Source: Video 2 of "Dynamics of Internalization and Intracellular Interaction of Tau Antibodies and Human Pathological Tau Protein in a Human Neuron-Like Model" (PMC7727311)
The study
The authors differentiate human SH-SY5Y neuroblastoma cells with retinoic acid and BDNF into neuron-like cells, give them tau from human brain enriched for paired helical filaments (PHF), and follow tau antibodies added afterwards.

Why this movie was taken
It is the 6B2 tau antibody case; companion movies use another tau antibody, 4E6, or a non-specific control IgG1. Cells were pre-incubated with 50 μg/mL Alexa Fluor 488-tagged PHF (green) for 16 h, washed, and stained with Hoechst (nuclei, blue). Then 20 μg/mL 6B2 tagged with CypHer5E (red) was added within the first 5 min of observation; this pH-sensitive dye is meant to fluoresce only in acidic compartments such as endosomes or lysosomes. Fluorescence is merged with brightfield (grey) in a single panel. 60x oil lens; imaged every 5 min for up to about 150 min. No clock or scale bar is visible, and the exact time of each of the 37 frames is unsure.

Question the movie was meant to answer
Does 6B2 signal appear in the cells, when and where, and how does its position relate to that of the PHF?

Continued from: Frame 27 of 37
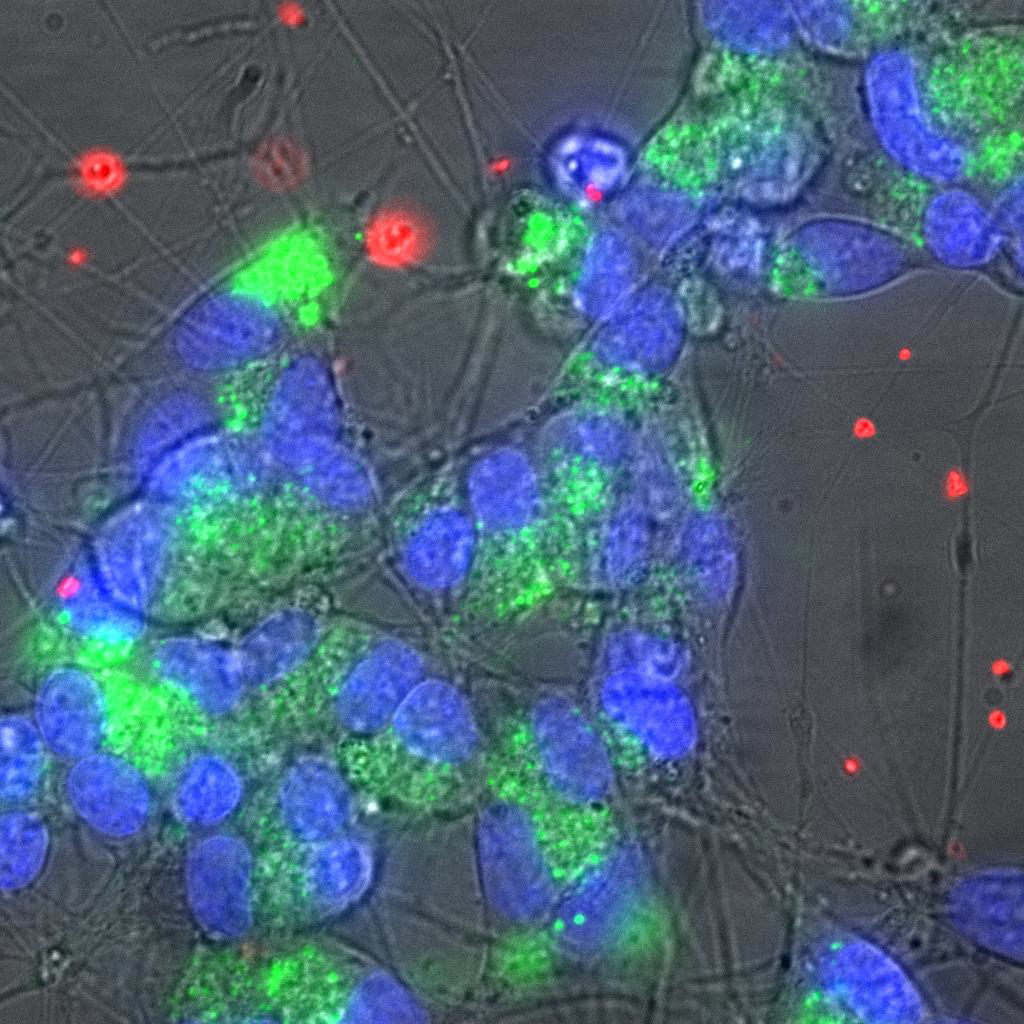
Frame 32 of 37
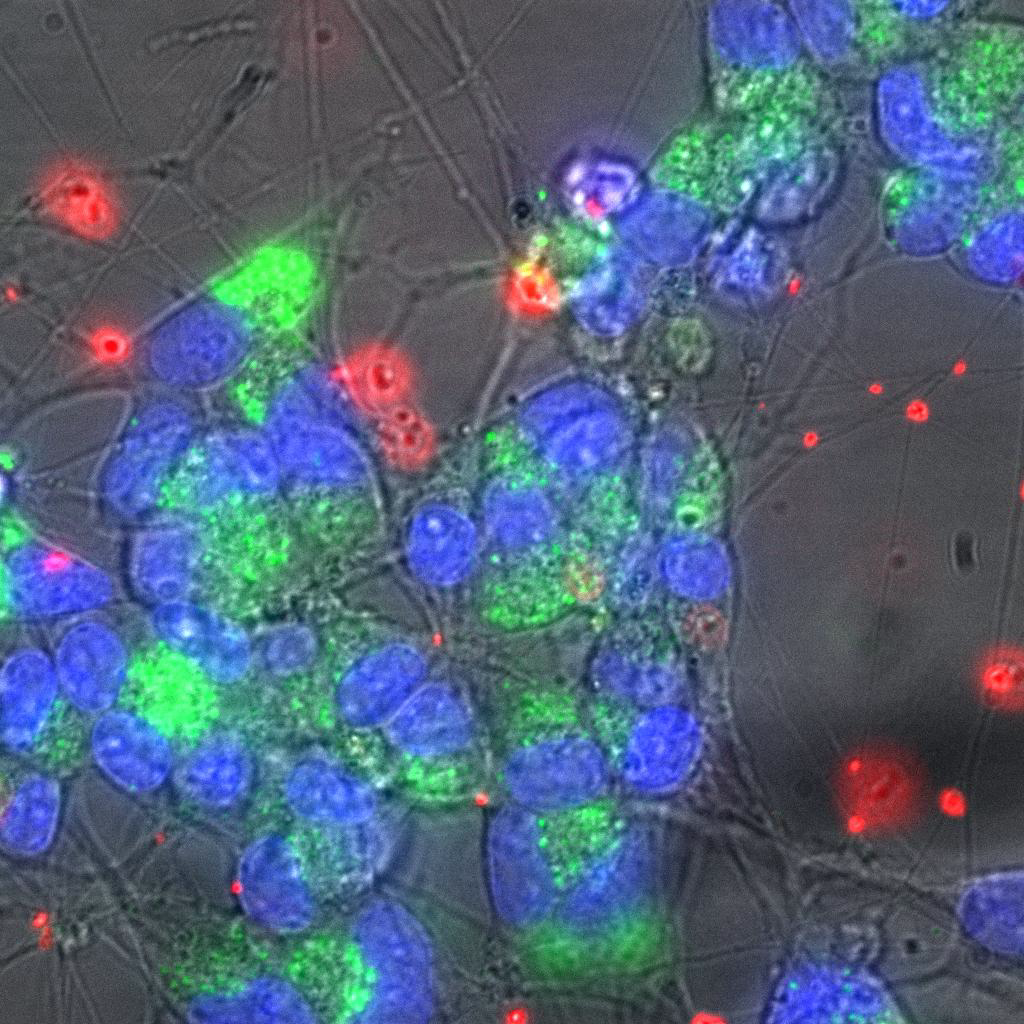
6B2 is now meeting cells more often, and its CypHer5E signal overlaps PHF for longer than the single-frame fleck seen earlier, though much of it still comes as large bodies landing from outside. One body drifts from beside the left migrating cell to the granular, PHF-bearing cell near the dying body and first overlaps its edge in this frame; that is too sudden for endocytosis and acidification, so surface capture or overlap in depth is likelier. Better candidates for uptake lie elsewhere. A faint ring over PHF-rich cytoplasm in the central cluster appears at frame 29 and stays, although a settled body out of focus would look alike. In the lower part of the left cluster, PHF granules between nuclei turn orange-tinged by frames 31–32 while other PHF does not, as expected if a little 6B2 reached those vesicles; the signal is weak. The left-edge speck touches PHF again at frame 29 and stays with its cell as the nucleus elongates. None is proven intracellular. CypHer5E also spreads across the Hoechst-bright body, while other nuclei stay unchanged, perhaps because a leaky dying cell binds antibody.

The spindle cell rounds up against the right-hand group with PHF still trailing its nucleus. The left migrating cell stops advancing, its store stretching back toward the cluster. PHF stays concentrated, without visible clearance.

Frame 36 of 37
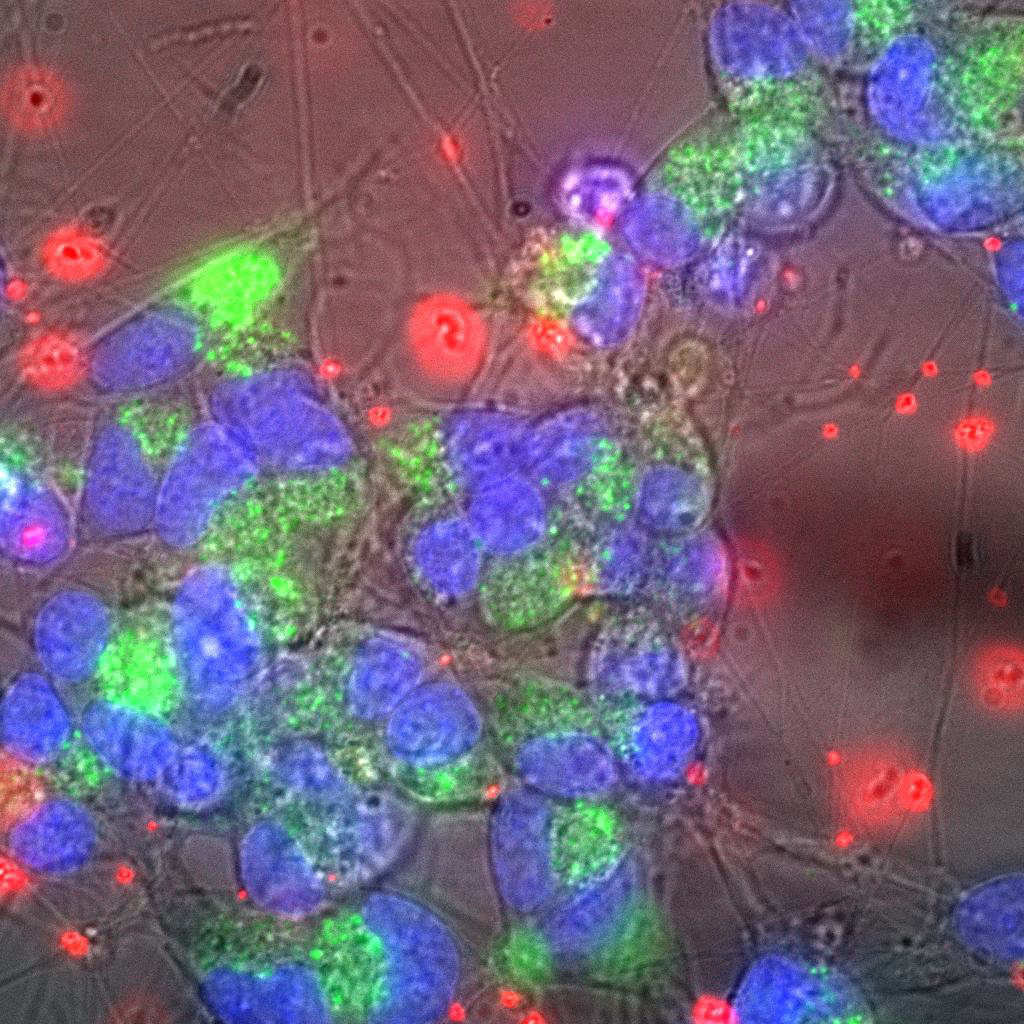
6B2 is now retained at a few PHF-bearing cells, while CypHer5E signal also rises across the cell-free medium, by roughly half its display level since frame 32. The 4E6 and IgG1 companion movies show a similar rise, so it is not a 6B2 response; more dye in suspension, a less alkaline medium or out-of-focus bodies could cause it, and faint diffuse signal over cells cannot count as uptake.

Local signal still stands out. The body that had just reached the granular cell beside the dying body stays with it, mostly below the PHF, so capture is likelier than chance overlap. The central-cluster ring shrinks to a brighter patch beside and partly over PHF, making it the better uptake candidate. The orange-tinged PHF granules in the lower left cluster persist. A broad CypHer5E patch also lies over a PHF-bearing cell cut by the field's left edge, but it is blurred and may be a body resting on top. The left-edge speck moves with its cell but now lies over the nucleus, away from PHF. Most other bodies remain outside cells.

The left migrating cell retracts sideways along a neurite, taking its nucleus and PHF together. Beneath it, neighbours' nuclei turn and part, separating their PHF stores. PHF remains concentrated, so no clearance is evident.

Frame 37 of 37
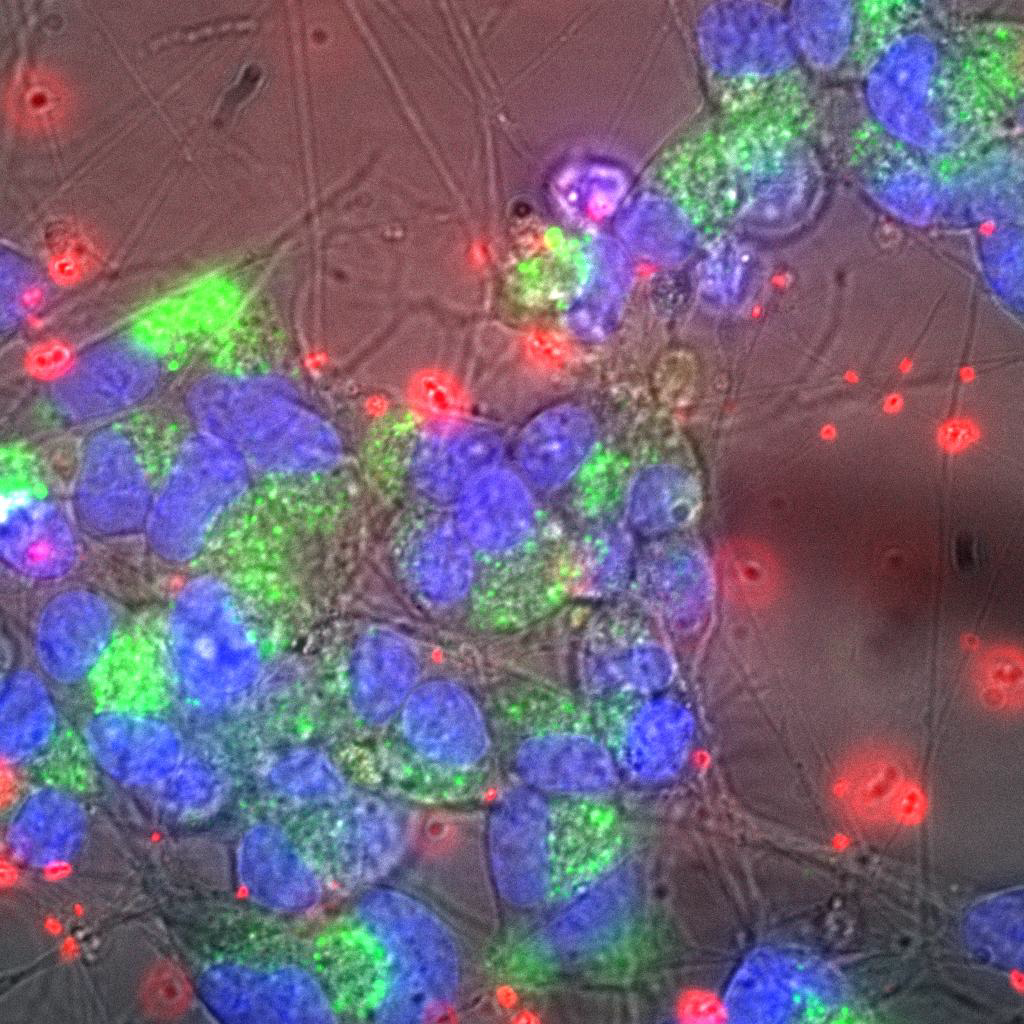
6B2 ends this movie associated with only a few cells, while PHF stays densely stored in most somata. The large CypHer5E-bearing body that floated between the groups now touches the central cluster's upper margin, over the edge of a nucleus and beside a PHF store. This is contact from outside, too recent to count as uptake. Signal stays with the dying body, below the granular cell's PHF and over the left-edge cell's nucleus, so capture there is fairly stable. The central-cluster patch persists next to PHF with slight overlap and remains the best uptake candidate, with the weak orange-tinged PHF granules of the lower left cluster as a second one; a single plane cannot place either inside an endolysosome. Most PHF stores still lack CypHer5E puncta, so widespread delivery of 6B2 to them is not evident, although unacidified antibody would be missed. The medium's raised signal has levelled off.

The left migrating cell keeps sliding sideways, its nucleus moving with a PHF store that flattens along the neurite, probably through adhesion and cytoskeletal traction. The central cluster's upper nuclei also separate, so the cells remain mobile without visible PHF clearance.

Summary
These neuron-like cells store internalised PHF-tau beside the nucleus, probably in endolysosomes; a fluorescent tau fragment fed to differentiated SH-SY5Y cells also collects in perinuclear acidic vesicles [PMC7427330], though no compartment marker confirms it here. The stores stayed dense, without obvious dispersal or clearance. Frame 1 shows another field, so tracking starts at frame 2. Cells moved within the clusters, carrying nucleus and PHF together: by frame 17 (about 65–80 min) one store had reached the left cluster's margin, and late in the movie this cell slid sideways along a neurite. One or two bodies in the upper group carried Hoechst-bright clumps and may be dying cells, while most nuclei stayed smooth.

6B2's CypHer5E signal was absent through frame 19 and appeared at frame 20 (about 80–95 min), on bodies outside cells that multiplied afterwards. From frame 24 a few cells acquired it, and by frames 32–37 (about 130–180 min) some retained it, while signal also rose throughout the medium. Times are rough: the ranges span even spacing over 150 min to 5 min per frame.

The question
The movie answers this partly. CypHer5E signal does appear, late and mostly outside somata (frames 20–37). A few cells acquire it: the dying body from frame 24, the left cluster's edge from frame 25, the central cluster from frame 29 and the granular cell at frame 32. The central patch is the best uptake candidate, lying beside PHF with slight overlap to the end; PHF granules in the lower left cluster turn faintly orange-tinged from about frames 31–32, a weaker one. The left-edge signal overlaps PHF briefly (frames 25, 29) but ends over the nucleus. Most PHF stores lack antibody puncta. The companions set the scale: 4E6 puncta come to overlap many PHF stores, whereas IgG1, like 6B2, gathers mostly as bodies outside cells, with specks over nuclei and few in PHF. Earlier work reports that 6B2 enters neurons, but binds mainly aggregated PHF and was ineffective against its toxicity [PMC5006503]. Single-plane images cannot prove internalisation, and unacidified antibody would be missed.

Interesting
First, CypHer5E shines on extracellular bodies and in the medium, where strong acidity is unexpected. IgG1 gives similar bodies, and both companions a rising background, so neither is special to 6B2. Antibody or dye aggregates are likely, acidic cell remnants possible; I am confident that most lie outside cells, not of their identity. Cell-free antibody, free dye, centrifuged antibody, a medium pH reading and a second pH-insensitive label would test this, with bafilomycin for the cell-associated signal.

Second, migrating cells carry their PHF store ahead of the nucleus in one case and behind it in another. The store may follow centrosome position and cell polarity. Joint movement is fairly certain, the mechanism a guess. LAMP1 and centrosome markers, with nocodazole or dynein inhibition, would test it.

Third, 6B2 signal spreads over a dying-looking body before the medium brightens, while other nuclei do not change, and is retained at its granular neighbour. Damaged cells may bind antibody non-specifically, or neighbours may engulf antibody-coated debris. I am moderately sure of retention, but not of death or engulfment. Annexin V, a membrane-impermeant dye, matched IgG1 and confocal z-stacks would separate these.

